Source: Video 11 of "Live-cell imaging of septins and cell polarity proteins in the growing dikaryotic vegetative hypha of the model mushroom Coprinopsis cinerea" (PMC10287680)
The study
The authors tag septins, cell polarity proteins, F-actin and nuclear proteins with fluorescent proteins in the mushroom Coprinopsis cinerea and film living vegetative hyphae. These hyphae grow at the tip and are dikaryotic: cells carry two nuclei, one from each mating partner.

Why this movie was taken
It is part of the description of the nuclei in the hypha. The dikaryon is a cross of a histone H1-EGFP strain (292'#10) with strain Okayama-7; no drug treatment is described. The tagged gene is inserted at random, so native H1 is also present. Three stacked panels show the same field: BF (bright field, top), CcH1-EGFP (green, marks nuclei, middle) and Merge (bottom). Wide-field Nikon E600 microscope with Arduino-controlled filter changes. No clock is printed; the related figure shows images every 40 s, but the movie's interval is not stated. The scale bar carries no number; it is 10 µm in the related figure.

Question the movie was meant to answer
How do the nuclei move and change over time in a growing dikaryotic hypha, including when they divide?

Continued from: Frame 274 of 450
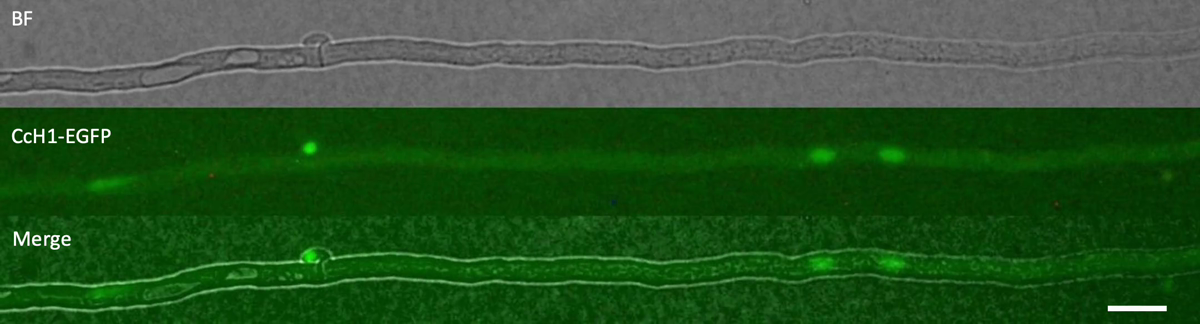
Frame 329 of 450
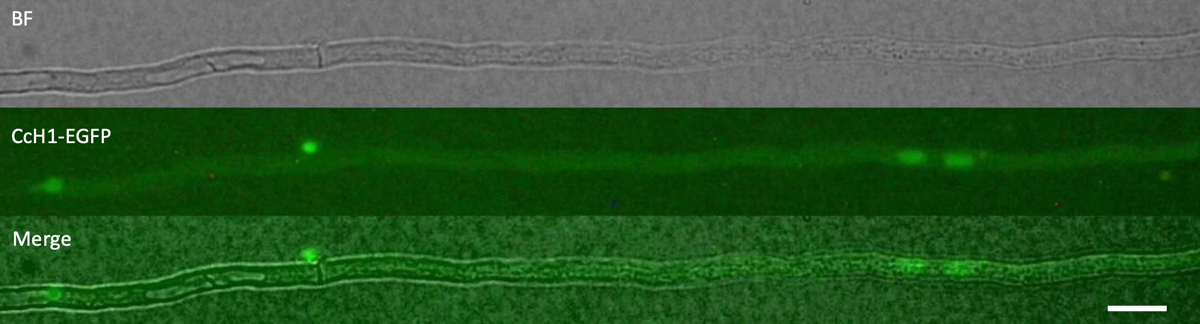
The forward nuclei are closing up into the tight pair expected of an interphase dikaryon. The leader advances about 11 µm and the follower about 15 µm, in uneven bursts, so their gap falls from about 12 to 8 µm, mostly late on. Partway through, they shift toward opposite sides of the hypha, much like the staggered parents before division. Separate motor attachments, with the follower pulled slightly harder, would explain this. Their H1-EGFP stays diffuse, without signs of mitosis.

Behind the clamp, the subapical daughter first rounds up from its stretched shape, then retreats about 10 µm before pausing, now about 44 µm from its partner. Its continued retreat after losing its stretch makes elastic recoil alone unlikely; rearward motor pulling is more probable. The transverse line below the clamp persists through focus changes, strengthening the case for a septum. The clamp nucleus remains compact and in place, so the forward cell is pairing while the cell behind is still not re-paired.

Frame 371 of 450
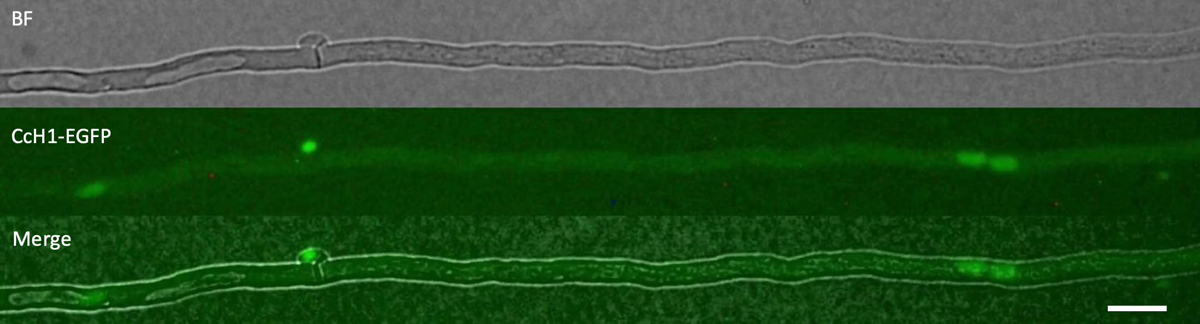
The forward nuclei complete their approach and now lie almost end to end, staggered toward opposite walls, as the parent pair did before division. Their gap first widens to about 9 µm as the leader jumps, then shrinks steadily to 5.5 µm. Both speed up late, but the follower moves faster (about 10 µm overall against 7.5 µm). Pairing therefore comes from the follower catching up, not from the leader waiting, as expected if a separate, stronger motor pull acts on the follower. Their H1-EGFP stays diffuse, fitting interphase.

Behind the clamp, the subapical daughter reverses its retreat. It advances about 7 µm, quickly at first, then pauses and resumes, and is now roughly 37 µm from its partner. A large vacuole follows close behind, its front abutting and then overlapping the nucleus, so vacuole pushing or shared cytoplasmic transport may contribute; I dismissed vacuole help too readily. The clamp nucleus remains compact and in place, so re-pairing is still incomplete. The septum beneath it persists.

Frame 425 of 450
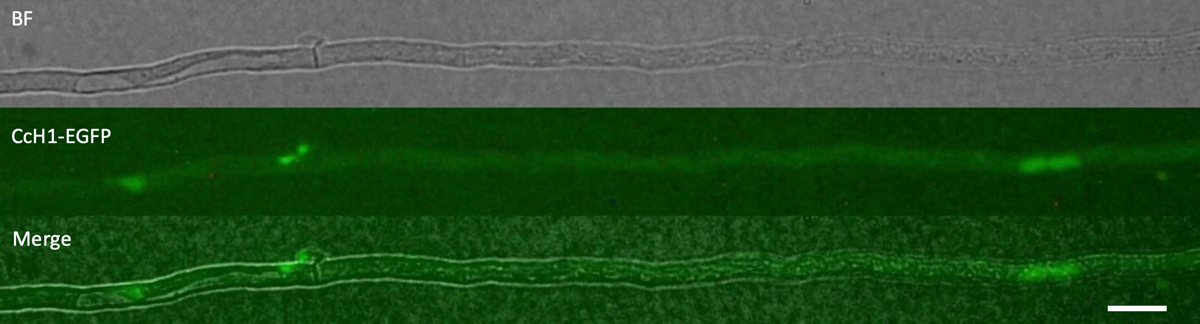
The clamp nucleus is finally escaping into the subapical cell, which implies that the hook tip has fused with the hyphal wall, although the opening itself is not resolved. The compact H1-EGFP mass stays put at first. It then sends a thin tail down from the hook, which runs about 4 µm back along the hypha before more chromatin follows, leaving two lobes joined by a narrow neck. The passage has lasted about two minutes and is unfinished. The neck suggests a small fusion pore, and the thread-first exit suggests pulling on one point, as during clamp entry. The chromatin emerges behind the septum, so it is restoring the second nucleus to this cell; the rear lobe of the dumbbell is not a new daughter.

The subapical daughter advances about 7 µm, mostly in two successive steps of about 2 µm before the exit began and smaller ones late, leaving it about 26 µm from the emerging lobe. Both partners therefore contribute to re-pairing.

The forward pair moves about 10 µm together, its gap holding near 5 µm, as expected of a coupled interphase pair.

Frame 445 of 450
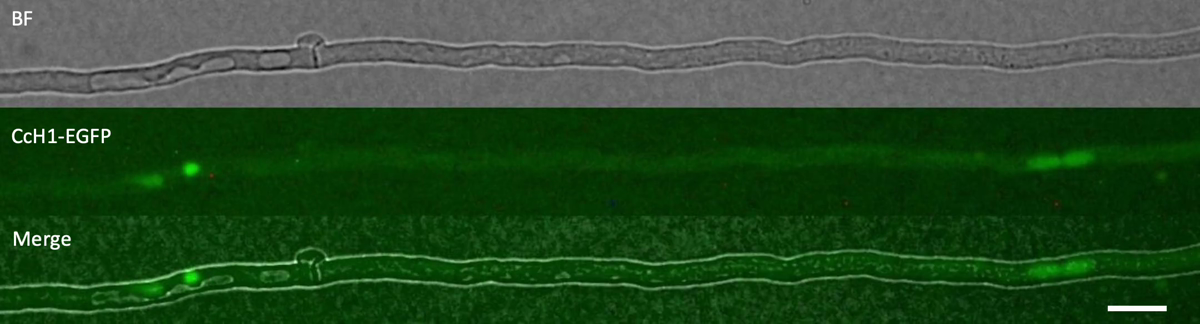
The nucleus released from the clamp joins its partner, so the subapical cell again holds two neighbouring nuclei. The rest of the chromatin clears the neck, and the rejoined H1-EGFP mass runs about 9 µm back down the hypha, stretched with a faint trailing tail. It then travels another 7 µm or so, rounds up to about 3 µm and stops. The subapical daughter creeps forward only 2 to 3 µm, so the released nucleus covers most of the gap, which falls from about 26 to 6.5 µm. It passes vacuoles that stay largely in place, making bulk flow unlikely and favouring motor pulling, probably along microtubules.

The hook is now empty, and the septum is crisp beneath it. The released nucleus remains brighter and more compact than its partner, so its chromatin has apparently not yet relaxed fully.

The forward pair advances only about 1 to 2 µm and stays closely staggered. Each cell now has a pair, the dikaryotic arrangement that clamp formation preserves, although H1-EGFP cannot identify the mating types.

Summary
The dikaryotic hypha extends at its tip, at about 2.2 µm/min, while keeping a pair of nuclei in each cell. From frame 31 to about 92, two elongated interphase nuclei slide beside a side-wall knob and fall from about 100 to 109 µm behind the apex. The knob grows steadily rearward, from about 2 µm wide to 5 µm by frame 122, and proves to be a clamp cell. By frame 116 both nuclei have condensed, and the leading one has entered the clamp. They begin separating their chromosomes nearly together by frame 122. By frame 177 there are four daughters: two forward, one behind the clamp and one inside it. The forward pair gains on the tip until the apex leaves the field, then closes to about 5 µm apart. Septa appear faintly from about frame 225 and are clear by 251, one across the hypha and one across the clamp mouth. The clamp nucleus starts to exit rearward at about frame 407 and lies about 6.5 µm from its partner by frame 445, so both cells again hold pairs. Motors on microtubules probably move the nuclei. Each time point lasts about six frames, and the opening card gives 40 s between them. The septa are therefore clear about 14 minutes after chromosome separation begins, and release runs from about 31 to 34 minutes.

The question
The movie answers it clearly for one division cycle. The nuclei oscillate near the growing clamp (frames 31–92), then one enters it as both condense (92–116). They divide almost synchronously (122), giving four daughters by 177. The forward daughters travel in bursts and pair up (177–371), while the subapical daughter retreats and returns before the clamp nucleus rejoins it (371–445). Tip growth continues through mitosis. The answer is partial on three points: H1-EGFP cannot tell the mating types apart, so the order swap remains probable rather than proven; spindles and motors are unlabelled; and hook fusion is inferred from the nucleus's exit.

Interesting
First, the clamp nucleus stays more compact than its three relatives, and remains brighter even at frame 445. Its total H1-EGFP signal is close to that of each forward nucleus, while its peak is about twice as high, so tighter packing explains the brightness better than extra H1. Confinement or limited nuclear import may delay decondensation. In the companion Movie 10, mCherry-SUMO2 leaves both nuclei at mitosis and returns to all four daughters, but its peak in the clamp nucleus reaches only about two thirds of that in the forward ones. Import there is therefore not blocked, though it may be weaker, or the small nucleus may simply be blurred. I am confident of the difference in compactness, but not of its cause. Z-stacks, an import reporter and a mutant with unfused clamps would test this.

Second, this compartment's nuclei enter and leave the clamp by a narrow end (frames 92–116 and 407–431). Pulling at the spindle pole body could explain both, though the fusion pore may also shape the exit. I am moderately confident. Co-imaging spindle pole body and tubulin markers, with dynein inactivation, would test it.

Third, the knob was already present at frame 31, and it more than doubled in width while interphase nuclei slid beside it. The nuclei may mark the clamp site, or a young clamp may capture them. The order is uncertain because this movie starts too late. Earlier imaging with polarity markers, and displacing nuclei with optical tweezers, could distinguish these possibilities.

